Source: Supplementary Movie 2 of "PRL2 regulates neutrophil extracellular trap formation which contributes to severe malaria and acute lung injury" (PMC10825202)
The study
The authors infect C57BL/6J mice with the malaria parasite Plasmodium berghei ANKA and ask what PRL2 does in myeloid cells during the disease. They compare wild-type littermates (WT) with mice lacking PRL2 in myeloid cells only (CKO).

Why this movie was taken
It is part of the two-photon imaging of lungs in living, anaesthetised, ventilated mice, 7 days after infection. The exposed lung is held by a small suction chamber. An injected PE-labelled Ly6G antibody marks neutrophils (red); injected Sytox Green, a DNA dye that does not enter intact cells, marks extracellular DNA (green); overlap looks yellow. Ten panels: WT1 to WT5 above, CKO1 to CKO5 below, apparently one mouse each. WT1 and CKO1 are black in the first frame; the reason is not stated. Images were taken every 10 s for 30 min as z-stacks of about 6 µm (3 µm steps). Clock at lower left; scale bars 20 µm.

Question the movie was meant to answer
How do neutrophils and extracellular DNA appear and behave over time in the infected lung, and do WT and CKO mice differ?

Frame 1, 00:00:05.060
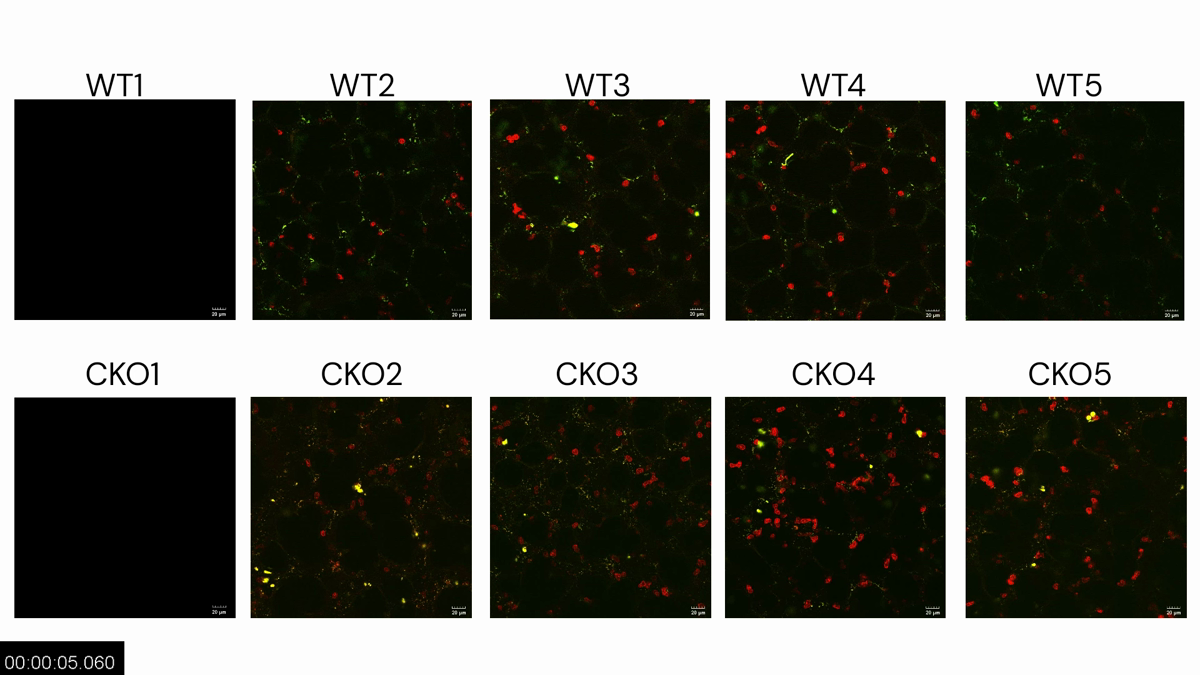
The lung's gas-exchange surface is being filmed in living mice: air-filled alveoli, seen as dark rounded spaces, separated by thin septa packed with capillaries. Neutrophils normally linger here because many of these capillaries are narrower than the cells, which must deform to pass. At sites of infection they crawl, cluster or die, and some expel chromatin as neutrophil extracellular traps (NETs), which can hold pathogens but also injure endothelium. The movie asks whether losing PRL2 in myeloid cells changes these behaviours in malaria.

At day 7, Ly6G-positive neutrophils already populate the septa of all eight visible fields, mostly as single compact cells. They look most numerous in CKO4, where several sit in groups, and sparse in WT5, so mice vary within each genotype. Sytox-positive puncta line the septa, clearly in WT2, and probably include DNA fragments on vessel walls, though tissue autofluorescence could contribute. Larger bodies positive in both channels occur in both genotypes, prominently in CKO2. They could be NETs, but dead neutrophils with leaky membranes or autofluorescent macrophages would look similar. WT4 shows a strand about 20 µm long whose one end meets a Ly6G-positive cell, the most NET-like shape here, although it was already out when imaging began. WT1 and CKO1 give no information yet, and a single frame cannot show movement or DNA release.

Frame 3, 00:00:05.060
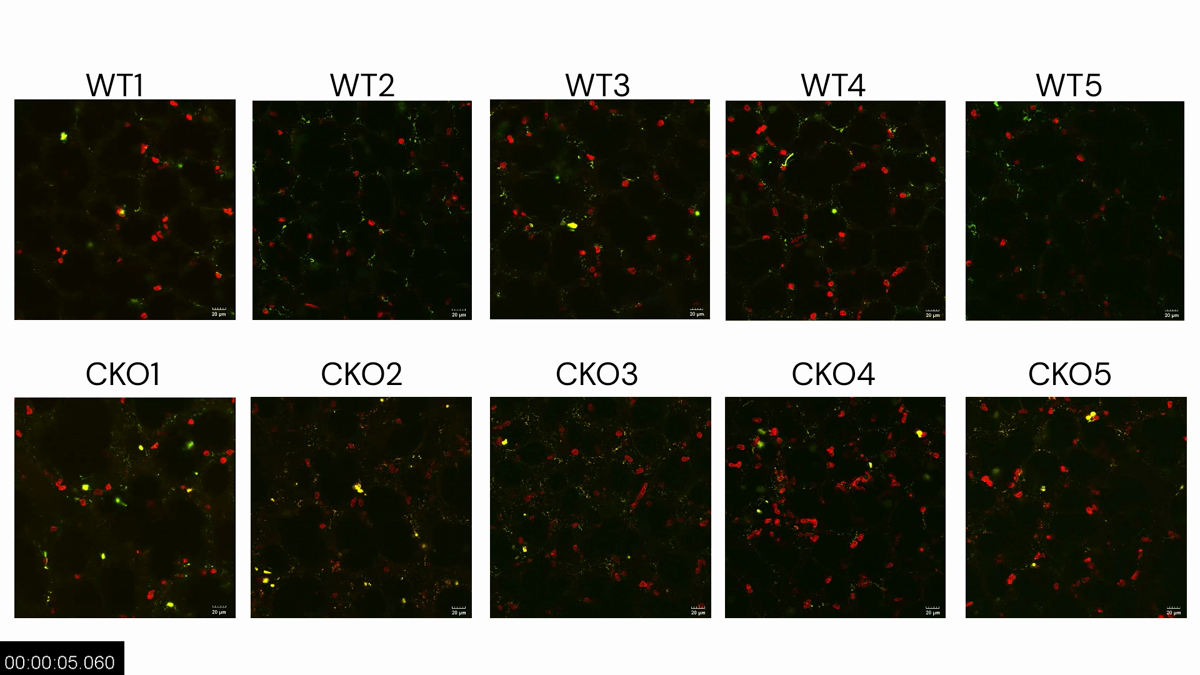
The neutrophils are exchanging places in the capillary bed, while the material positive for both Ly6G and Sytox stays put. In WT3 the neutrophil clusters at one edge have largely broken up, and in WT4 cells now line up in a septum that held fewer before. This fits neutrophils pausing, then crawling or being carried on by blood flow. CKO3 shows a long Ly6G-positive streak, and WT2 a shorter one; these may be cells stretched in narrow vessels, several in file, or cells moving during the scan. CKO4 keeps its groups, though individual positions shift.

The double-positive bodies in WT3, CKO2 and CKO5, and the WT4 strand, hold position, so they are not free-flowing debris; anchored NETs, dead cells or macrophages all remain possible. No new DNA release is evident. WT1 and CKO1 are now visible, with more Sytox-bright bodies in CKO1, but one pair cannot establish a genotype effect. The clock has not advanced, so speeds cannot be estimated.

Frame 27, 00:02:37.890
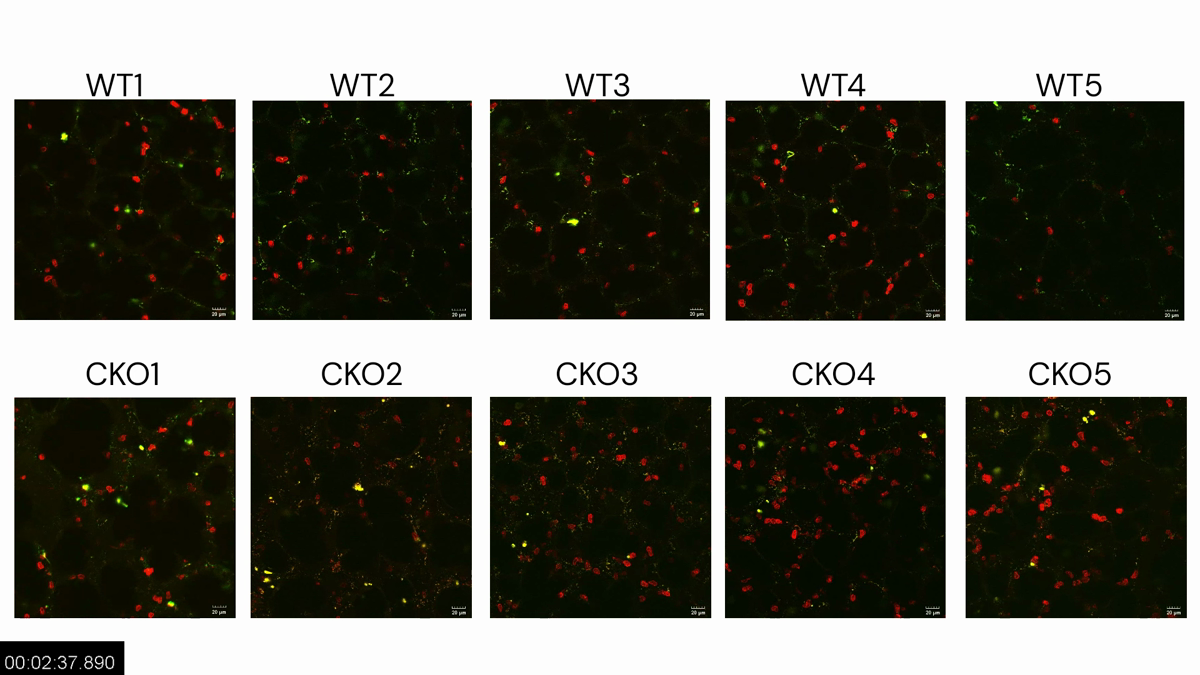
Neutrophils keep trafficking through the capillaries during these two and a half minutes, while much of the Sytox-positive material stays anchored. In WT2, WT4 and WT5 many septal positions fill or empty within tens of seconds. That is probably too fast for crawling alone, so blood flow likely carries cells between pauses, though individuals cannot be followed securely. Other neutrophils linger, including a small group in WT1.

In CKO5, neutrophils gather around a fixed double-positive body and then partly thin out, which could reflect attraction, adhesion or a capillary bottleneck. The row in CKO4 disperses, yet that field stays crowded. CKO3's long streak is gone, making a fixed structure unlikely, and compact neutrophils now occupy its lower septa.

In WT1, Ly6G and Sytox signals that overlapped now lie side by side, so some overlap may be only a neutrophil passing extracellular DNA. The WT4 strand stays joined at its base to a neutrophil while its free end curls into a loop by about 1:36 and the length between loop and cell fades to a thin thread. Other neutrophils touch the free end and leave. This fits flexible DNA tethered to a cell and bent by flow or ventilation, but its release is not shown. No consistent genotype difference is visible.

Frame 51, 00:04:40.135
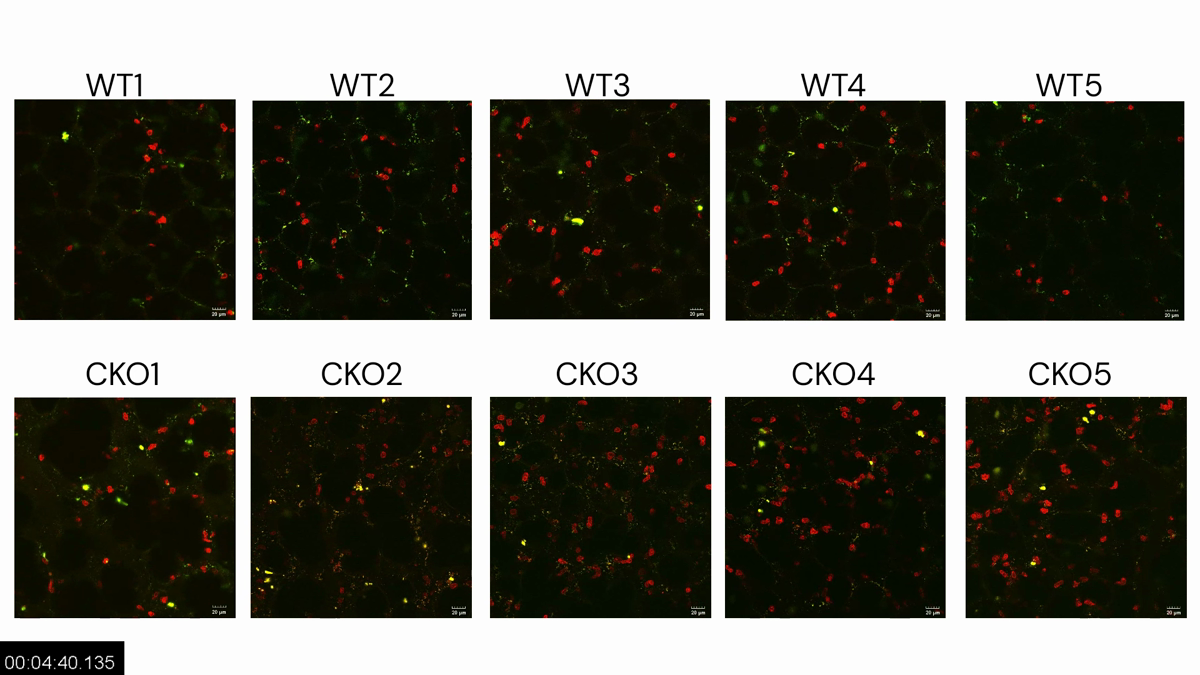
Neutrophils now show two behaviours: brief passage through some septa and prolonged retention in others. In WT4 a file of neutrophils fills one septum and then disperses within about a minute, while in WT3 a group appears at one edge only at the end of the interval. Such bursts fit cells queuing in narrow capillaries and being released by changes in flow. In CKO4, by contrast, a central chain of neutrophils persists for two minutes beside a small double-positive spot, and CKO5 keeps neutrophils next to its fixed bodies. Adhesion, attraction to damaged material or obstructed flow could hold them there.

The WT4 strand loses its cell but not its place: the neutrophil at its base slides away by about 4:09, the connecting thread breaks into puncta, and a V-shaped hook remains. DNA anchored to the vessel wall could persist like this after the cell has gone. The larger WT3 and CKO5 bodies stay anchored, but CKO2's central body looks smaller and frayed; loss of material or a depth shift could explain that. No neutrophil visibly releases DNA. CKO3 to CKO5 look more crowded than most WT fields, but CKO1 does not, so a genotype effect remains unproven.

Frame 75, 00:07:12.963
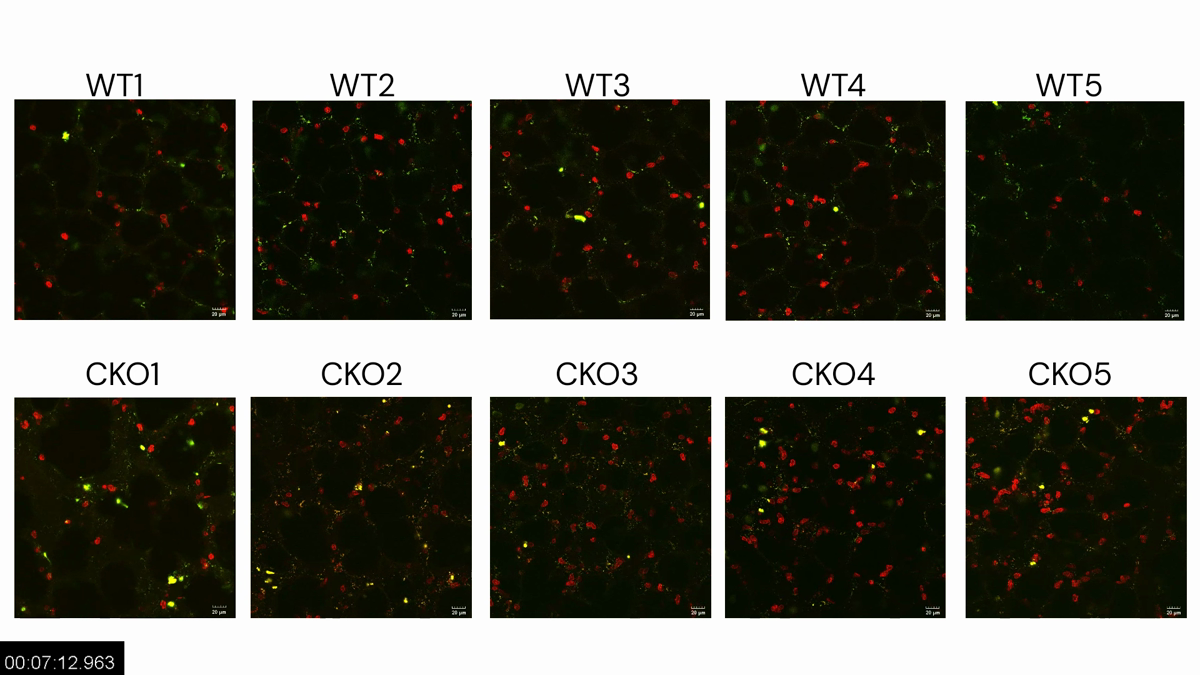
Retention is temporary at some sites and lasting at others. The group at one edge of WT3 stays for about 90 seconds and then clears between roughly 6:12 and 6:42, and WT1's upper cluster also breaks up, so weak adhesion or a capillary plug relieved by flow probably held them. In CKO4 the arm of the central chain nearest its small double-positive spot thins, but a clump of neutrophils stays at the capillary junction throughout, and in CKO5 a neutrophil stays pressed against the lower double-positive body. CKO5 ends with a denser band of neutrophils near another fixed body, which may be a transient jam.

WT3's large body remains anchored as neutrophils come and go. In CKO4 the upper of two neighbouring bodies gradually brightens; dye entry, newly exposed DNA or a depth shift could explain this. In CKO1 a large double-positive body with a smaller companion appears in the lower septa in the last seconds. It was absent about ten seconds before, so it was probably carried in by flow.

WT4's hooked remnant straightens and breaks up around 5:41 and is gone by 6:11, as if the last anchored DNA were washed away or digested. No neutrophil is seen releasing chromatin, and no consistent genotype difference emerges.

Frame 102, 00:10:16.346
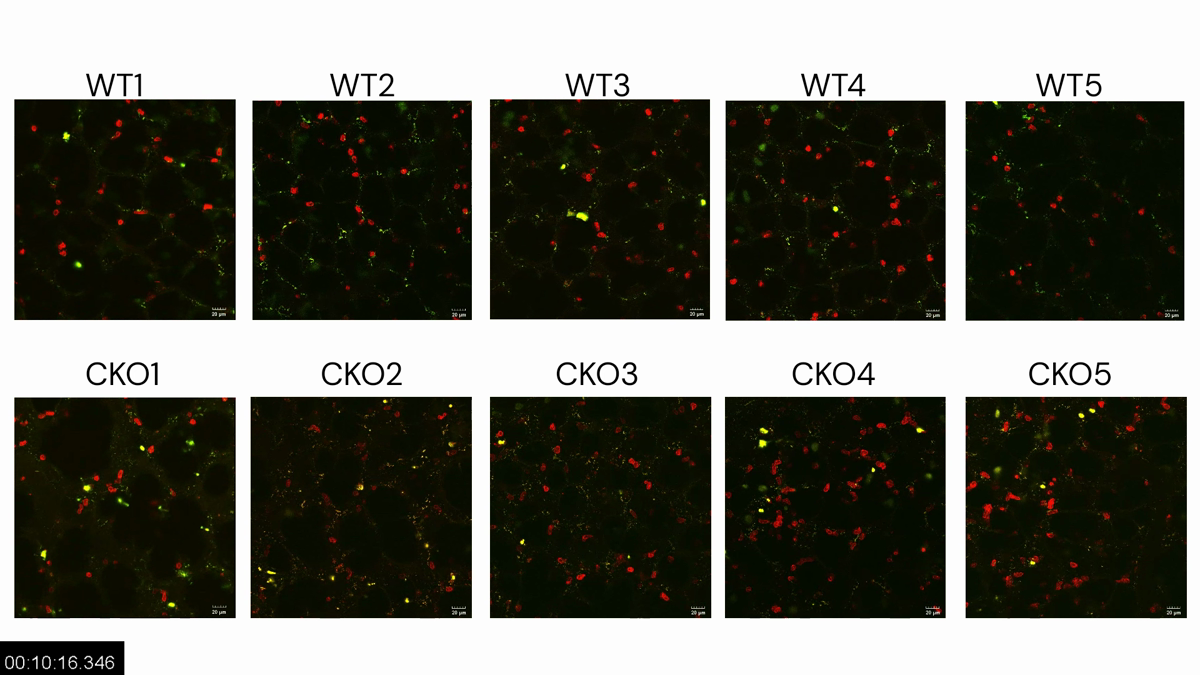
Passing material leaves DNA behind in CKO1. The large double-positive body stays for only about 15 to 20 seconds, and when it has gone a ragged, cloud-like Sytox patch roughly 15 to 20 µm across covers a septal junction that carried only puncta before. The patch persists to the end of the interval. A dying cell or chromatin clump smeared onto the capillary wall would do this, and so would a trapped NET fragment; the source cell is not seen. Elsewhere in CKO1 neutrophils settle over a fixed, tailed Sytox strand from about 8:44, and by 10:16 a bright double-positive body covers it. WT1 gains a body by 9:15. These sudden arrivals fit circulating dead cells or DNA-bearing fragments lodging.

The jam in CKO5 relaxes: the dense band of neutrophils thins by about 8:14, yet a smaller cluster remains near the fixed body, held by adhesion or refilled by newcomers. In CKO4 neutrophils regroup along a septum from about 9:15. The main bodies in WT3, WT4 and CKO4 stay anchored, but CKO5's two upper bodies, touching at the start, have drawn apart while staying compact, more like slowly crawling cells than free DNA. No neutrophil is seen expelling DNA, and no genotype effect is established.

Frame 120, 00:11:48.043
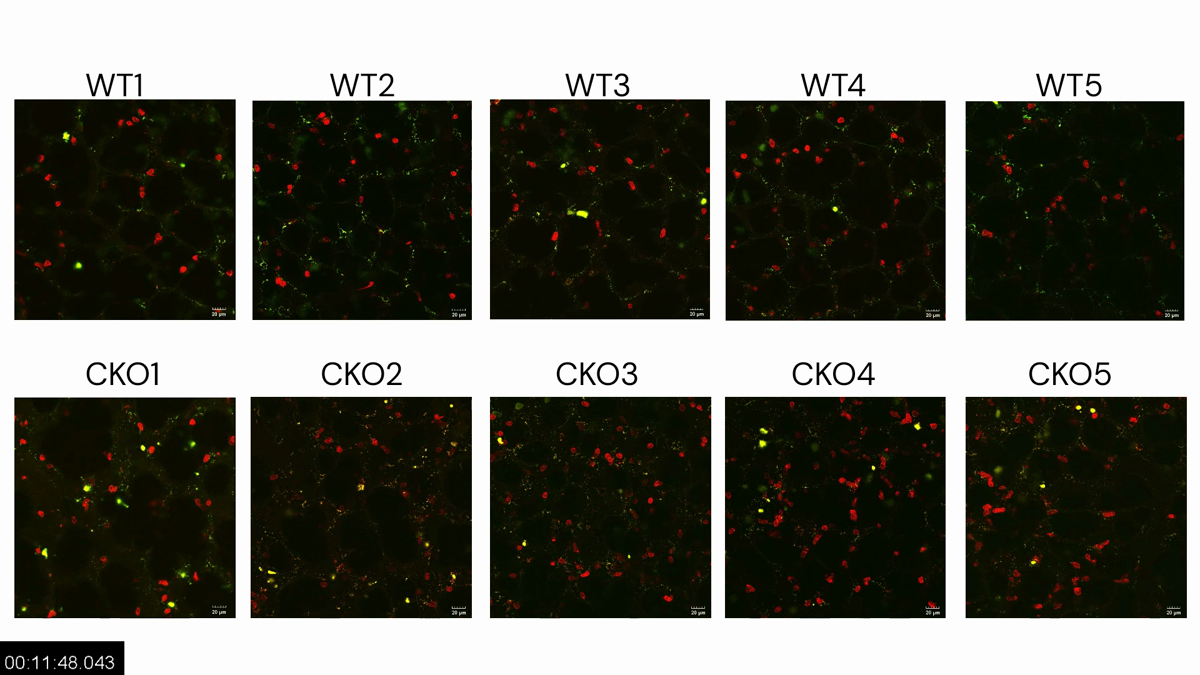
Neutrophils keep forming and dissolving brief queues. In CKO3, which had mostly scattered cells, a group gathers in the upper septa by about 10:46, stays through 11:17 and has loosened by 11:48. WT4 loses most neutrophils from its lower septum while several line up in an upper one. Both changes fit cells slowing in narrow capillaries until flow or weakening adhesion releases them. The neutrophils beside WT3's large double-positive body also thin late in the interval, so this body does not hold them lastingly. In CKO4, by contrast, neutrophils build up at the central capillary junction and file down the septum leading from it. CKO5 retains a cluster at one side plus elongated cells, probably squeezed along capillaries.

The WT1 body that appeared by 9:15 is still there, so lodging can last for minutes. CKO1 keeps its ragged Sytox patch, which neutrophils pass without removing, and the bright body over its tailed strand. Material bright mainly for Sytox could be DNA from other cell types or neutrophil remnants lacking Ly6G. No neutrophil visibly releases DNA, and both genotypes show similar transient clustering.

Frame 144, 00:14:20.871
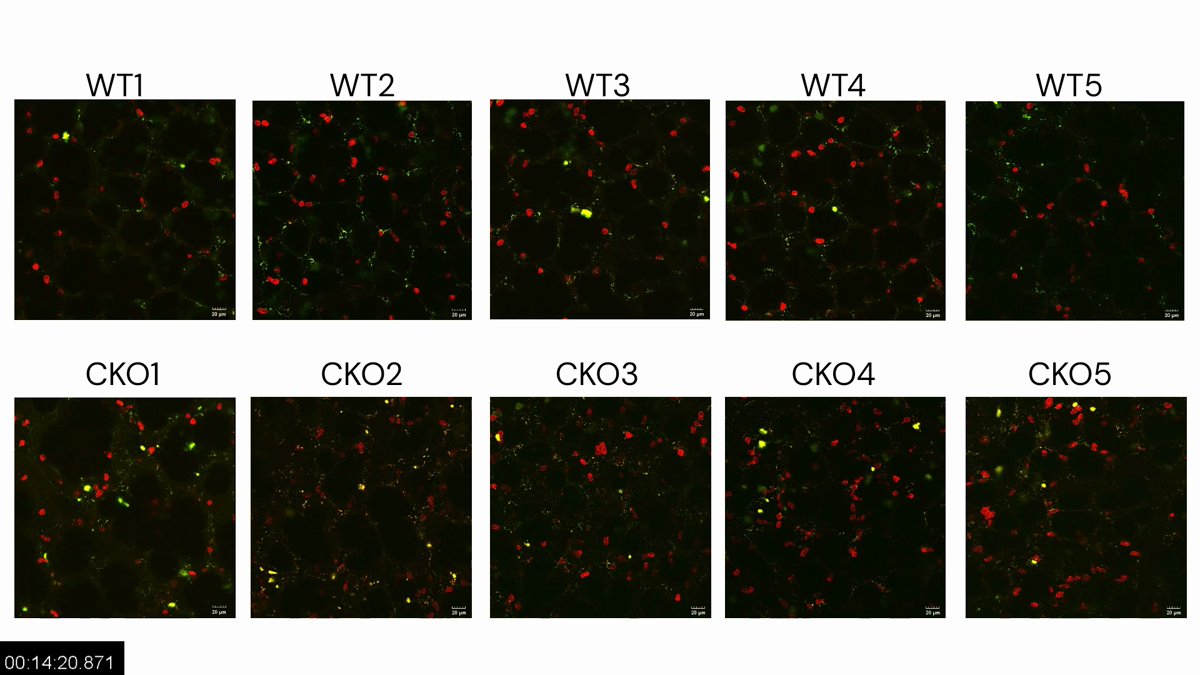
Neutrophils keep clustering and dispersing, but the sites shift. In CKO4 a branching central group, probably held at a capillary junction, is fullest at about 12:50 to 13:20 and has loosened only partly by 14:20, when a chain of cells still runs down from the junction. In CKO3 scattered cells give way to a tight clump by about 13:50 that is still there at the end. In CKO5 neutrophils accumulate from about 13:19 in septa near double-positive bodies. Adhesion or recruitment there is possible, but a flow-driven jam would look the same. WT4 and WT5 mainly show rapid turnover.

WT1's Sytox-positive body is gone by 12:18 after about three minutes, probably washed away. In CKO1 the bright body leaves by about 12:49 and the tailed strand beneath it looks unchanged, so the body had docked there without visibly adding DNA; the ragged patch remains. CKO5's two upper bodies keep creeping apart toward the field edge, at only a micrometre or two per minute, which suits living phagocytes better than NETs. WT3's large body stays anchored but changes outline, perhaps flexing or rotating. No neutrophil visibly expels DNA. The tighter groups are in CKO fields here, but similar clusters appeared earlier in WT.

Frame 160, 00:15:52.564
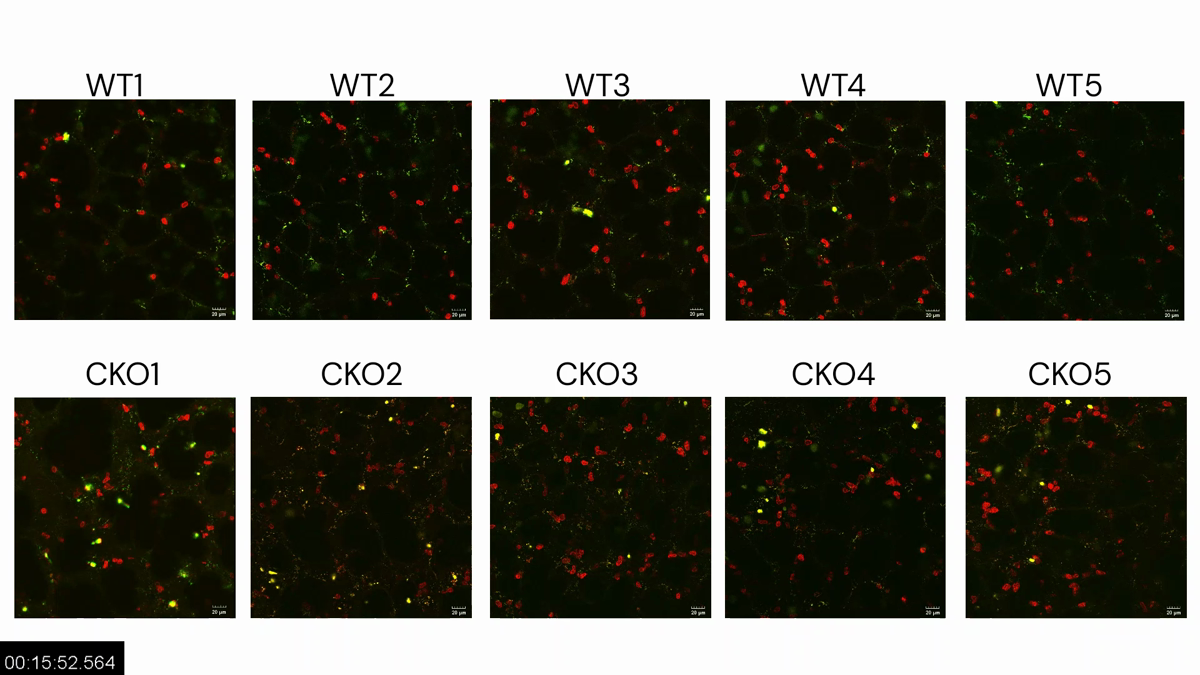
Some neutrophils now hold on to anchored material while most are released. In WT1 a neutrophil reaches a compact double-positive body by about 14:51, spreads against it and is still in contact at 15:52. In CKO1 a neutrophil site beside one small body has been occupied, with few gaps, since about 4:09. Adhesion, surface scanning or a tight fit could each explain this; uptake is not shown. In WT3, by contrast, a neutrophil against the anchored body around 15:21 has left by 15:52.

Crowding otherwise shifts between septa. CKO3's tight clump lasts until about 14:51 and is broken up by 15:21; neutrophils then gather along the lower septa. In CKO5 the lower band clears while a cluster at one side remains and several cells sit beside a fixed double-positive body. CKO4's central chain keeps its shape past 15:00 and only then empties, leaving cells at the junction. WT4 gains neutrophils late, around two septal regions, so bursts are not confined to CKO.

CKO1 gains a pair of Sytox-bright bodies beside neutrophils in its lower septa. Arriving fragments, dye entering dying cells or a depth shift could explain them; no neutrophil visibly expels chromatin.

